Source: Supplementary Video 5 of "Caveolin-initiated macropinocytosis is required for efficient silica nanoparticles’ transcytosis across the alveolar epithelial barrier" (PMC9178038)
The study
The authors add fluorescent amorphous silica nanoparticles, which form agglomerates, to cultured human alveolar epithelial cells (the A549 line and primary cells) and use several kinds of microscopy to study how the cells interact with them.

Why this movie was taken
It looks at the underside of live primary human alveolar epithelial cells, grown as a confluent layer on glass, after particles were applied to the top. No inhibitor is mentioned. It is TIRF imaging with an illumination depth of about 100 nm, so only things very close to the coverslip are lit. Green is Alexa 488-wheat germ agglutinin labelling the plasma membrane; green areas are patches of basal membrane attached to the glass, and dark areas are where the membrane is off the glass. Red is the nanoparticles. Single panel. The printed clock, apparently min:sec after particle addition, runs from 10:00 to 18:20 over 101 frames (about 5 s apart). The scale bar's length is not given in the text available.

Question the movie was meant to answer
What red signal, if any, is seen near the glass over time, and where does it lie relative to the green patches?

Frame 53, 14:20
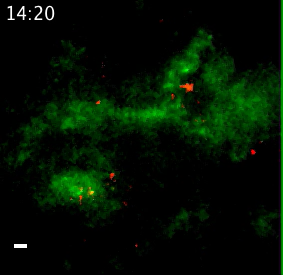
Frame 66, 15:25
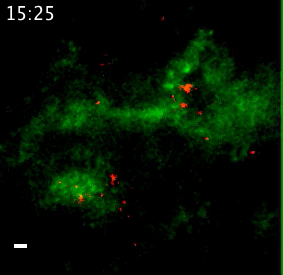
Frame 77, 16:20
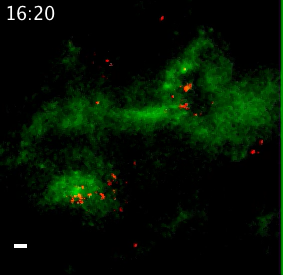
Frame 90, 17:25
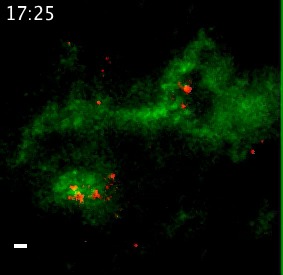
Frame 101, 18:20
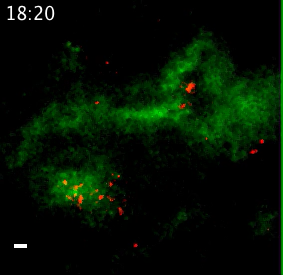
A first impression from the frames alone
The pocket edge switches from transient to stable silica within about 10 seconds. Before 14:00 signals at the pocket's upper edge form and vanish within seconds to tens of seconds. At about 14:10 a group enlarges sharply and then remains through 18:20, changing size and becoming more compact by about 16:40. The lower-left rim also holds silica in most frames after about 15:10. A sudden switch followed by minutes of holding suggests a change of state: docking or clustering of loaded vesicles, agglomeration past a size that can drift away, or the cleft narrowing until particles are trapped.

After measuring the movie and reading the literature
One silica clump settles suddenly beneath lung cells
At one spot under a layer of human lung cells, a large clump of silica lit up within one 5-second frame and stayed for the remaining four minutes, although fainter silica had been showing at that spot for about a minute beforehand.

The tests that would settle cause (particle height, fusion, compartment markers) cannot be run on this file. What can be said is that at 1 of 6 chosen sites with rising red, in one field, silica changed abruptly from coming and going to staying.

Silica applied to the top of the cells is seen here reaching the glass. At the upper-left pocket edge the change falls at frame 51 (14:10), with a 6.7-fold higher mean afterwards. It survives comparison with a drifting, autocorrelated signal. No earlier run above a moderate threshold lasted over six frames; afterwards all 51 frames are above it. Drift, repeated frames and changes in green do not explain it.

Several results narrow the claim. Fainter silica lay within 2.3 px of the spot in all 11 preceding frames and was strengthening; measured in a small disc, the fitted rise takes about 11 frames rather than one. This partly meets the first reader's refuting condition of a group already there but deeper. A cluster a few pixels away had switched on at frame 11 and off at 16, equally abruptly. The lower-left rim changed about a minute later, had held silica before, and has overlapping ranges; the other four comparison sites overlap too. Three sites were steady through the first half of the movie. A rim-wide change of state is therefore not supported.

My reading (about 50%) is a large agglomerate descending into the thin lit layer where parts of it had been dipping in, then being held. Red in the whole pocket rose from 5,252 to 16,979 in that frame, so foci visible just before could not supply it; yet the pocket had reached 15,209 earlier, and clipping blurs the ratios. Agglomeration near the glass stays at about 20%. The pocket's dark area shrinks gradually, but nearby green does not step. Descent, docking and trapping are inferences. The clump lies where red and green overlap, which the authors call undecidable as to inside or outside.

Fig. 5D pictures this clump and the text speaks of linear accumulation and trapping, without timing single arrivals. In PMC4256261, virus particles at the basal surface likewise arrive, pause and stay. What is left as new is one timed case. Movies 6-8 show abrupt arrivals in another cell line at greater depth and do not test it. The next check is the raw data of the other two Fig. 5E recordings: count clean steps against gradual rises.

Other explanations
A. Agglomeration of foci already near the glass, about 20%. For: a focus drifts left from about x 200 to 194 in frames 41-50 and ends at the clump (a check kymograph); pocket total once as high before. Against: too little visible red in frame 50.
B. Pocket narrowing as cause of the switch, about 10%; possibly a help to holding. For: dark pocket area falls 512 to 151 px, central green rises 4 to 19. Against: gradual over the whole movie; nearby red-free green 21 before, 24 after, with few red-free pixels left after frame 54.
C. Fusion at frame 51, about 10%. For: later compaction; green on the clump falls 73 to 49 while red falls less, 198 to 167. Against: no reporter; leakage of about 0.05-0.2 of red in isolated spots; the authors call two-colour sites undecidable.
D. Quick sideways arrival from outside the lit layer, about 5%: not resolvable at 5 s.
E. Focus, drift or splice, under 3%: rejected.
F. Change of state along the whole rim, under 3%: rims change about a minute apart, other sites steady or overlapping.

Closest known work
Nearest opened outside paper: PMC4256261 (passages). Pseudorabies particles by TIRF travel to the exit site, pause docked for seconds, jerk at fusion, then stay mostly immobile outside. Same: arrival then lasting holding at the glass-facing surface. Different: single virions, fusion reporter, kidney cells. 
PMC9178038 (source; opened): clump pictured, accumulation and trapping stated; single-event timing absent. 
PMC1876815 (passages): vesicles enter or leave the evanescent field as slow brightness changes; small secretory granules. 
PMC6768543 (passages): silica agglomerates cross mouse alveolar epithelium in large compartments; no basal timing. 
PMC6277416 (abstract opening only): exocyst tethers vesicles before fusion; not tested here. 
Left as new: one timed, abrupt and lasting arrival of a large silica clump at one pocket edge in primary cells.

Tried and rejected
Focus jump, drift, repeated frames, bleaching: rejected. Permutation test ignores autocorrelation, so repeated against autocorrelated noise on a trend: the step stands. One switch for both rims: change-points at frames 51 and 63. Clean steps at other rising sites: 0 of 5. Sudden membrane approach: no step in nearby green. Green on the clump as a membrane-bearing vesicle: much of it fits leakage, not pressed. Merging of visible foci: not enough red in frame 50, but not excluded from earlier totals. Movies 6-8 as controls: not comparable. A dwell-time distribution needs more than one held event.

